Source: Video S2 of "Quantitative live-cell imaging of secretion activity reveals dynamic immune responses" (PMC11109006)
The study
The authors develop a method to follow cytokine secretion from single living immune cells over hours to days. Cells sit in open-topped nanoliter wells (80 µm wide) whose glass floor carries capture antibodies; secreted cytokine caught there binds fluorescent detection antibodies in the medium and is imaged by TIRF microscopy.

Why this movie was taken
It is part of a comparison of stimuli. The cells are group 2 innate lymphoid cells (ILC2s) from wild-type mouse fat tissue, expanded in culture; about 500 were loaded per chamber, so wells hold zero to several. Four chambers of 996 wells are tiled: IL-2 (top left), IL-2 + IL-25 (top right), IL-33 (bottom left), IL-2 + IL-33 (bottom right). Grey is bright field; green is IL-5 signal, magenta is IL-13 signal, and overlap looks white. The signal is cumulative: it shows cytokine captured since the start, not the momentary rate. One frame per hour, clock 0 to 13 h. Scale bar 1000 µm.

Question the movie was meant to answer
Does IL-5 and IL-13 secretion differ among the four stimuli, in how many wells, when and how strongly?

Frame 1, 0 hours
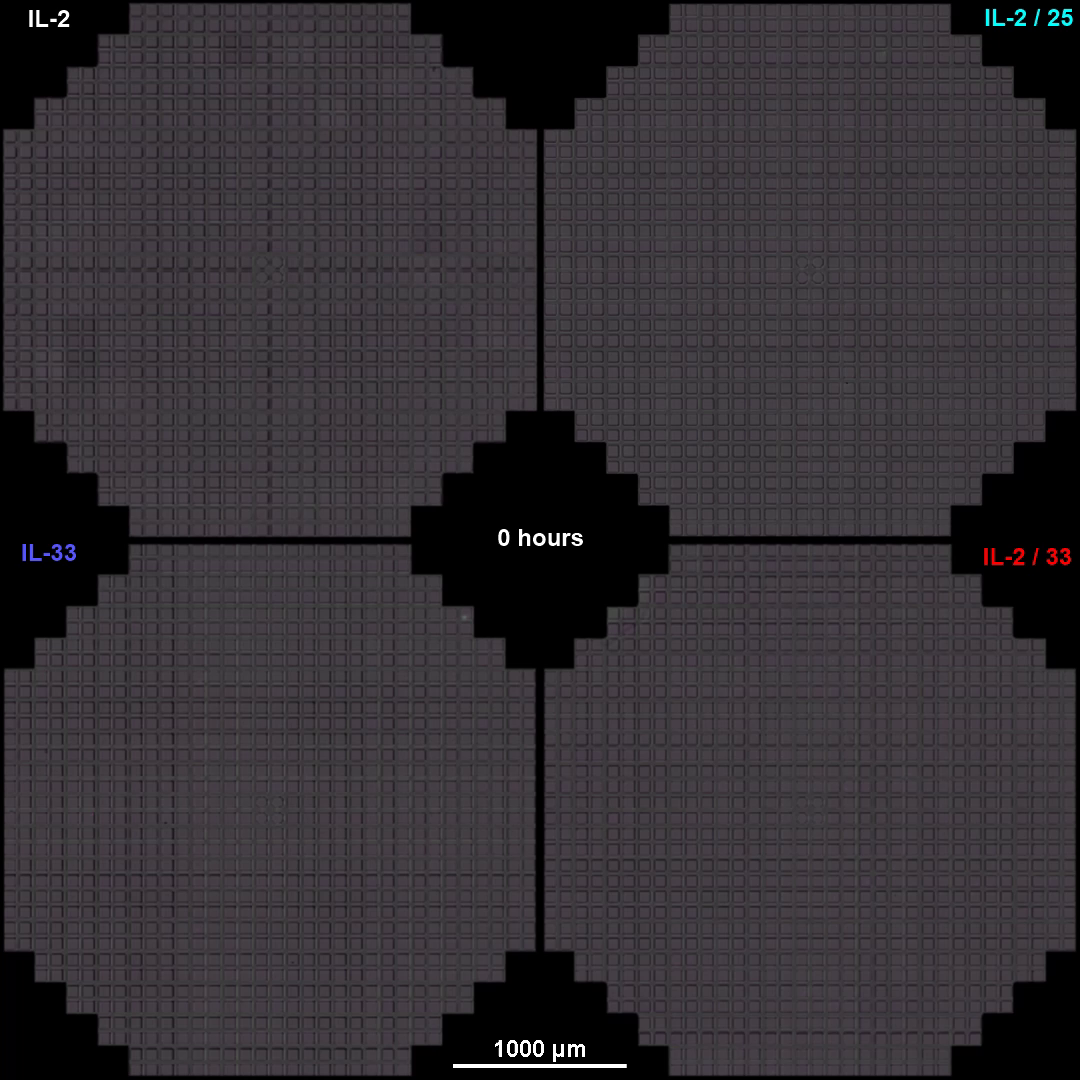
Group 2 innate lymphoid cells (ILC2s) from fat are tissue-resident lymphocytes without antigen receptors; they act on cytokine cues from their surroundings. In other work, IL-33, an alarm signal from damaged or stressed cells, acts through ST2 and MyD88 to activate NF-κB and p38, while IL-25 acts through IL-17RB. IL-2 signals through JAK-STAT5, supporting survival and often amplifying the alarm response. The cells then transcribe, translate and export IL-5, which sustains eosinophils, and IL-13, which acts on epithelium, smooth muscle and macrophages. The four chambers ask whether IL-2 alone suffices, whether IL-33 needs IL-2, how IL-25 compares, and whether single cells release both cytokines together.

With about 500 cells per 996 wells, random loading should leave roughly 60% of wells empty, 30% with one cell and 9% with more, so even a full response should light only a minority of wells.

At 0 h the ILC2s have released no detectable IL-5 or IL-13: every chamber lacks well-shaped signal above a faint uneven background. The cells themselves cannot be made out at this scale. The shared dark start argues against much cytokine carry-over from culture, and fits cells that must make most of their cytokine anew, though undetectably low secretion remains possible.

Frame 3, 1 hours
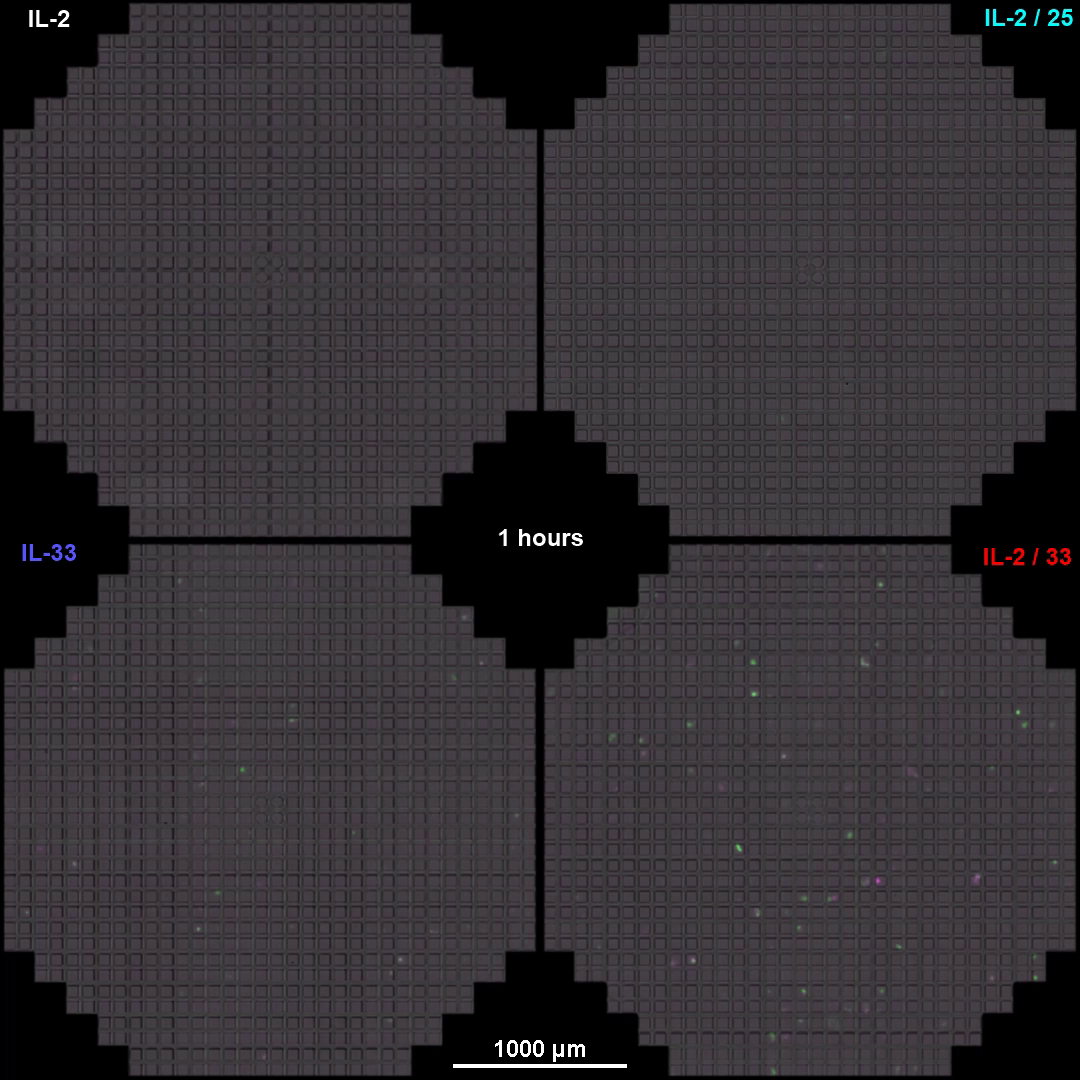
ILC2s given IL-33 have begun secreting within the first hour, with or without IL-2. A few faint spots came first, then several times more: now roughly 40 wells with IL-2 + IL-33, and fewer, mostly dimmer ones with IL-33 alone. So IL-33 does not need added IL-2 to start secretion, though IL-2 probably speeds or strengthens it. IL-2 alone and IL-2 + IL-25 show no clear response; perhaps these cells carry little IL-17RB, or IL-25 signals more slowly.

Such speed suggests poised cells. In other work, ILC2s keep *Il5* and *Il13* accessible and partly transcribed, so ST2 signalling may draw on existing mRNA as well as new transcription.

Each spot fills only part of its well, as expected if the floor captures cytokine close to the secreting cell. Most spots are IL-5-dominant, a few IL-13-dominant and some mixed. At least one early IL-13-leaning well now shows both, hinting at staggered release, although unequal detection sensitivity could contribute.

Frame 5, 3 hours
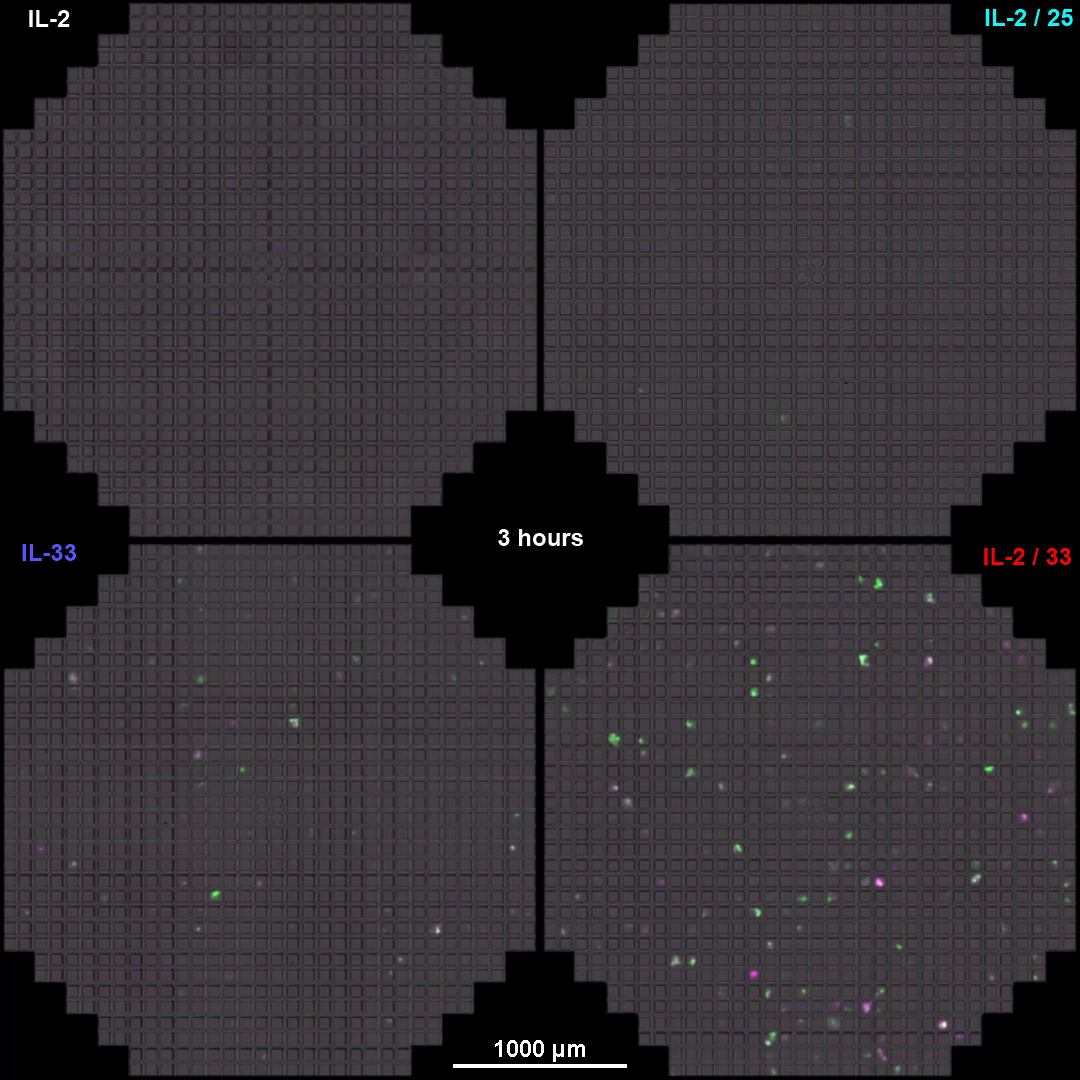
ILC2s given IL-2 + IL-33 are both recruiting new secretors and releasing more from nearly every well already positive. Detectable wells have roughly doubled, to perhaps 80-100, and many that were dark at 1 h now carry strong signal. With IL-33 alone, only a few wells have become bright and most remain faint, so STAT5 input from IL-2 probably raises both the chance of responding and the output per cell, for instance by boosting transcription or translation.

Individual cells differ in pace rather than in whether they continue. Every clear early IL-5 well has gained signal, most by more than half in two hours; only a few small ones gained about a quarter to a third, which in a cumulative record means their release has slowed, not stopped. Others have grown into broad or lobed patches, perhaps as cells crawl while secreting, or because a well holds several.

The early IL-13-leaning well has become mixed, but another has brightened while staying IL-13-dominant, so co-release is not obligatory on this timescale. IL-2 + IL-25 now shows two or three faint wells, a late, rare response; IL-2 alone remains silent.

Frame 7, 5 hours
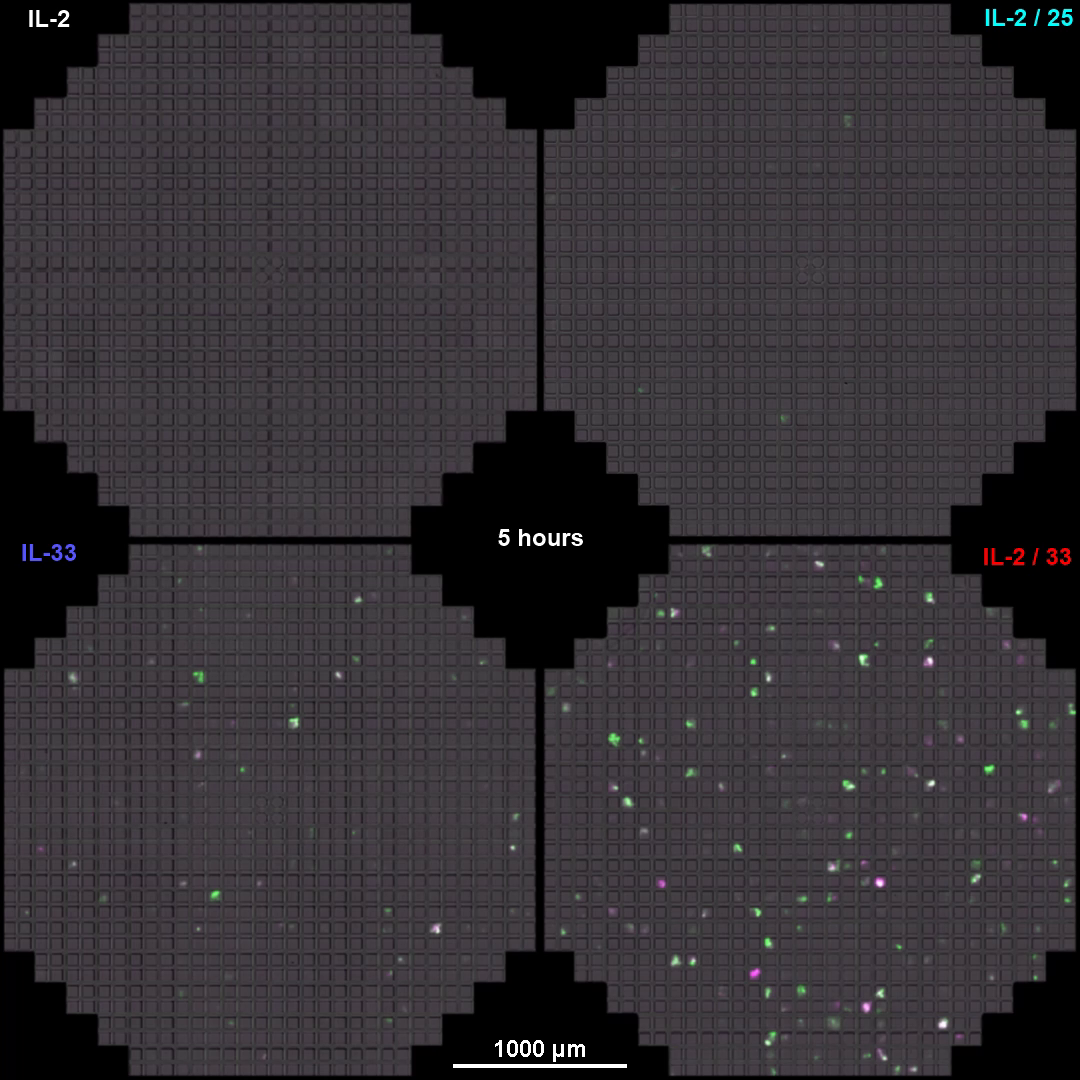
ILC2s given IL-2 + IL-33 are still starting to secrete, but recruitment has slowed: roughly 110-130 wells are now positive, about 30 more than at 3 h against some 60 newcomers in the previous two hours. Captured cytokine nevertheless accumulates as fast as before, so the cells recruited earlier now supply most of it. About 400 wells should hold cells, so empty wells are not the limit. Cells more likely differ in ST2 level or activation threshold, with late starters needing new transcription.

Release is uneven between cells. The strong IL-5 wells all continue to gain, typically by about a third since 3 h, while roughly one established well in eight, mostly small, barely changes, as if those cells secreted briefly and then slowed. Neighbouring faint wells have brightened. Some newly bright wells carry both cytokines: one, barely visible at 3 h, clearly showed both by 4 h, so release can be nearly simultaneous. Other wells remain IL-13-dominant, so secretion of the two is linked but not locked together.

With IL-33 alone, a few new mixed wells have appeared and some faint ones have strengthened, so these cells respond fully but rarely. IL-2 + IL-25 keeps its same few weak IL-5 wells; IL-2 alone stays silent, arguing that STAT5 input needs an alarm signal.

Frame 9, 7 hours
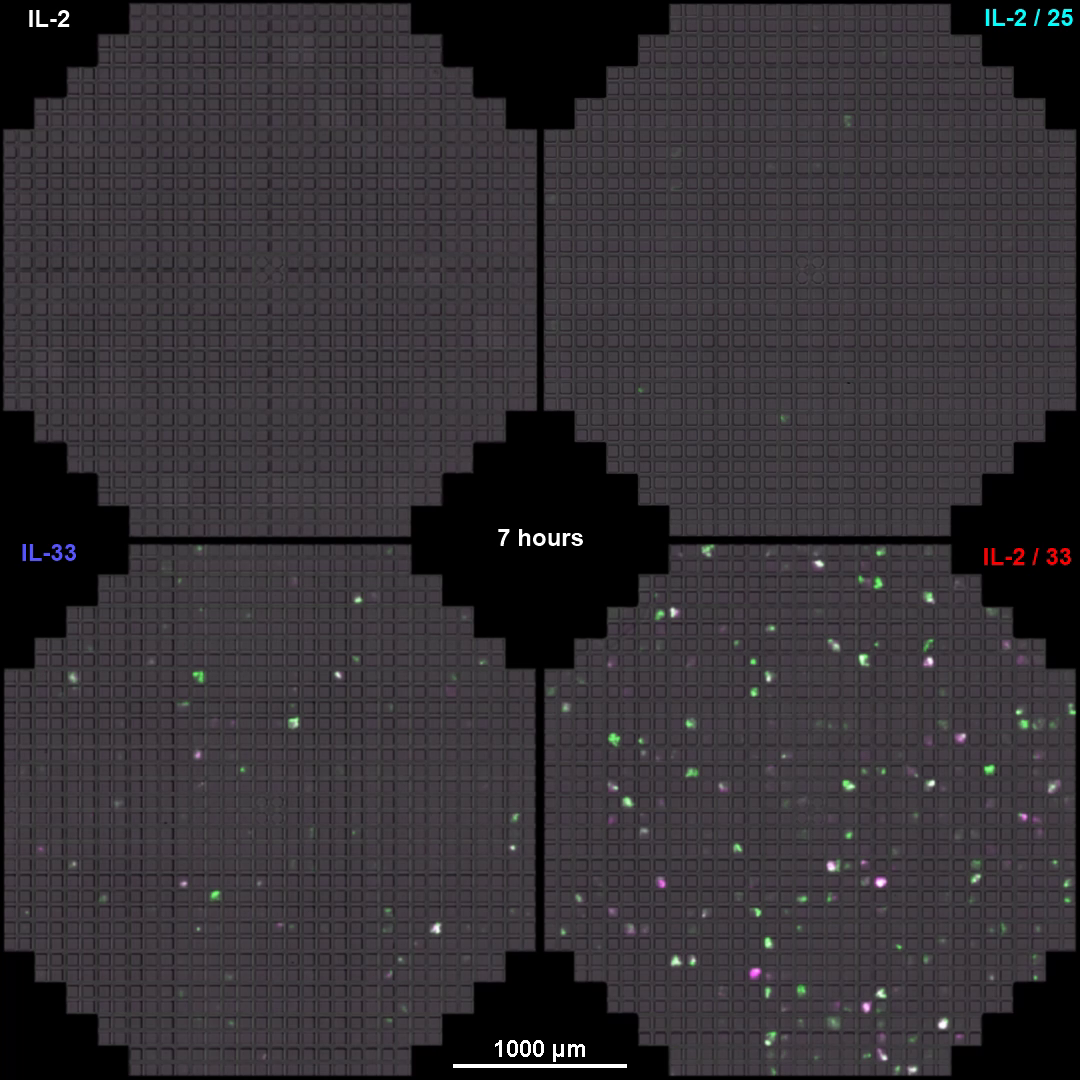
ILC2s given IL-2 + IL-33 are now recruiting fewer new secretors, about 20 wells in two hours, and most of the added signal comes from a minority of cells already releasing: some two dozen wells supply half of it. Total capture still rises at nearly the earlier pace. One nearly dark well gains clear IL-5 by 7 h, so late starters still occur. About a quarter of the strong IL-5 wells look unchanged since 5 h, while the rest gain slowly. Because captured cytokine persists, flat wells mean slowed or paused release, unless their local capture sites or the display are saturated. Negative feedback on ST2 signalling or mRNA decay could explain a true pause.

The wells that strengthen include IL-5-dominant, mixed and IL-13-leaning ones, and the two cytokines rise in about the same proportion as before, so neither takes over the later phase. In the strongest IL-13-dominant well IL-5 has roughly doubled yet remains the minor product, so the balance seems cell-specific.

With IL-33 alone, several weak wells appear and one faint well becomes clearly IL-13-leaning, so slow, sparse recruitment continues without added IL-2. IL-2 + IL-25 gains no clear secretors and IL-2 alone remains silent, which weakens the idea that IL-25 is merely a few hours slower.

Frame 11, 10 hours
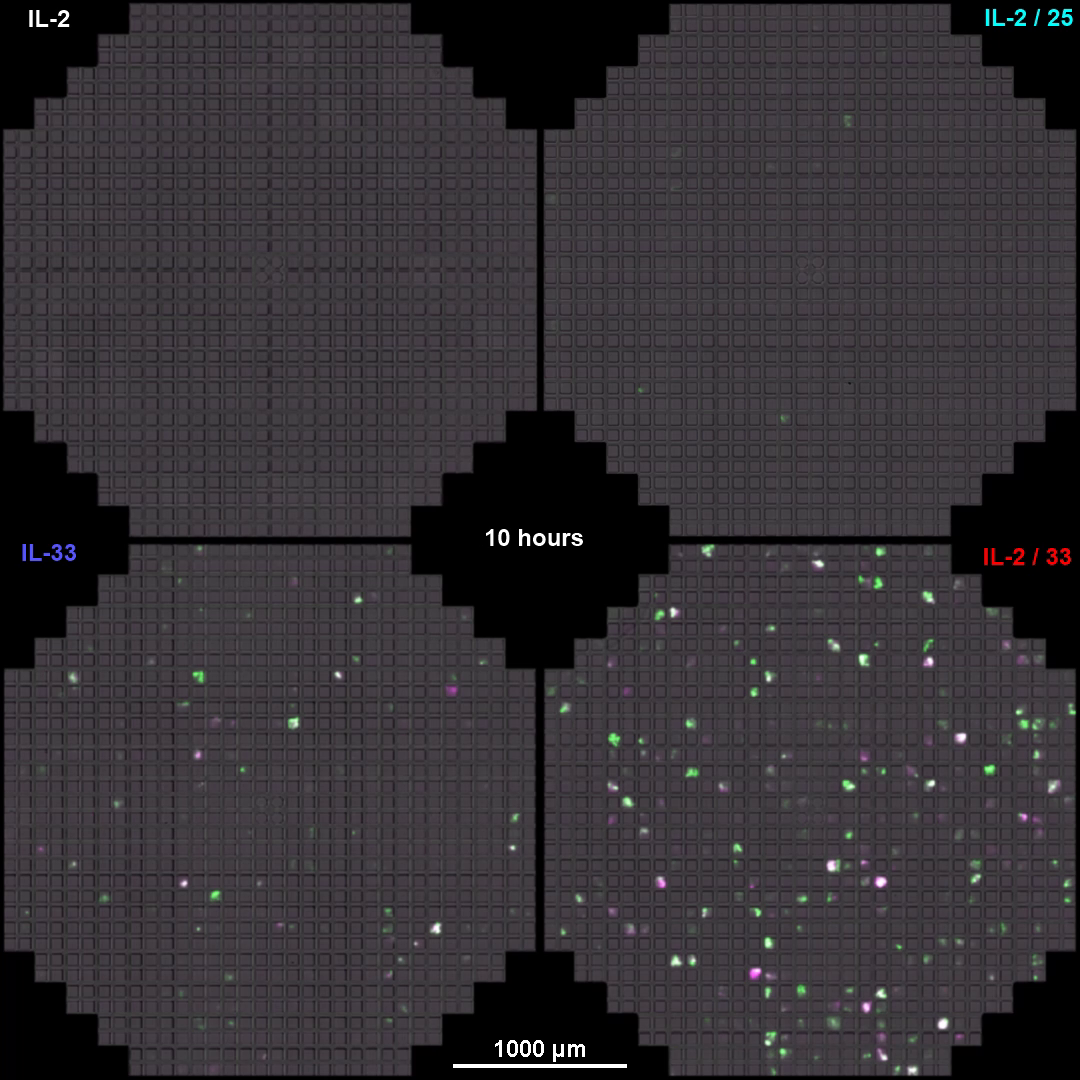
ILC2s given IL-2 + IL-33 have not reached a plateau: captured cytokine has grown by about a quarter since 7 h, nearly as fast as before, and some 20 more wells have become positive, bringing the total to roughly 150-175. Established cells are nevertheless slowing. Most strong IL-5 wells look almost unchanged since 7 h, so later starters and still-active cells now sustain the output; many of the flat wells are well below display saturation, which favours real slowing, although local capture sites could be full. One IL-13-leaning well is strongly positive for both cytokines by 9 h, and wells dark at 7 h near the chamber's right edge now carry IL-5.

With IL-33 alone, a barely visible well becomes clearly IL-13-dominant, mostly between 9 and 10 h, and an older IL-13-leaning well turns more mixed. Several weak wells also appear or strengthen. Late starters can be IL-5-dominant, mixed or IL-13-leaning in both IL-33 chambers, so timing does not fix the balance; cell-specific transcript levels or stability are likelier causes.

IL-2 + IL-25 keeps its few weak wells and IL-2 alone stays silent. Low IL-17RB in these fat-derived cells now seems likelier than slow IL-25 signalling, but receptor levels are not measured here.

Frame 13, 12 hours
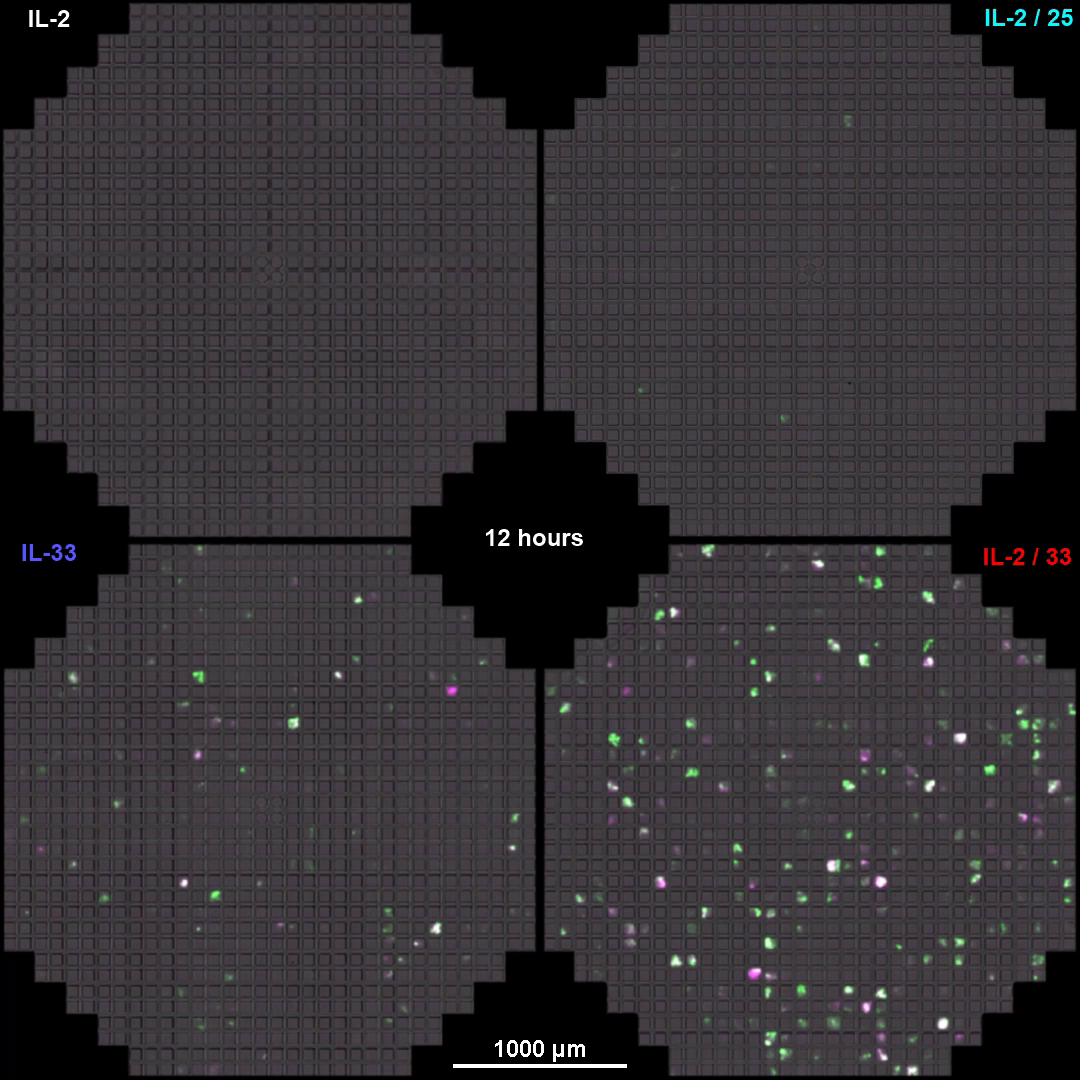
ILC2s given IL-2 + IL-33 continue to add cytokine at an undiminished pace, about a fifth more since 10 h, although fewer cells carry it. Around 20 further wells have become positive, and at least four that were dark or nearly dark at 10 h are now clearly IL-5-positive, three of them with substantial IL-13. Older IL-13-leaning and mixed wells have also strengthened. Meanwhile about half of the established wells have gained less than a tenth. Onset therefore remains staggered over many hours, as reported for fat ILC2s given IL-33 in other work (PMC10482971), and these late starters offset cells that slow. The gains also show that detection antibody is not exhausted across the chamber. Most of the flat wells lie below display saturation, so they more likely reflect cells that slowed or paused, although their own capture sites may be full.

With IL-33 alone, the cell or cells in the well that turned IL-13-dominant by 10 h have kept releasing: IL-13 rises markedly by 12 h with little visible IL-5. This sustained bias suggests the two genes or mRNAs can be controlled separately within responders. More than half of the other established wells barely change, while a few weak ones appear.

IL-2 + IL-25 keeps its few weak wells and IL-2 alone stays silent, so neither has shown a delayed broad response by 12 h.

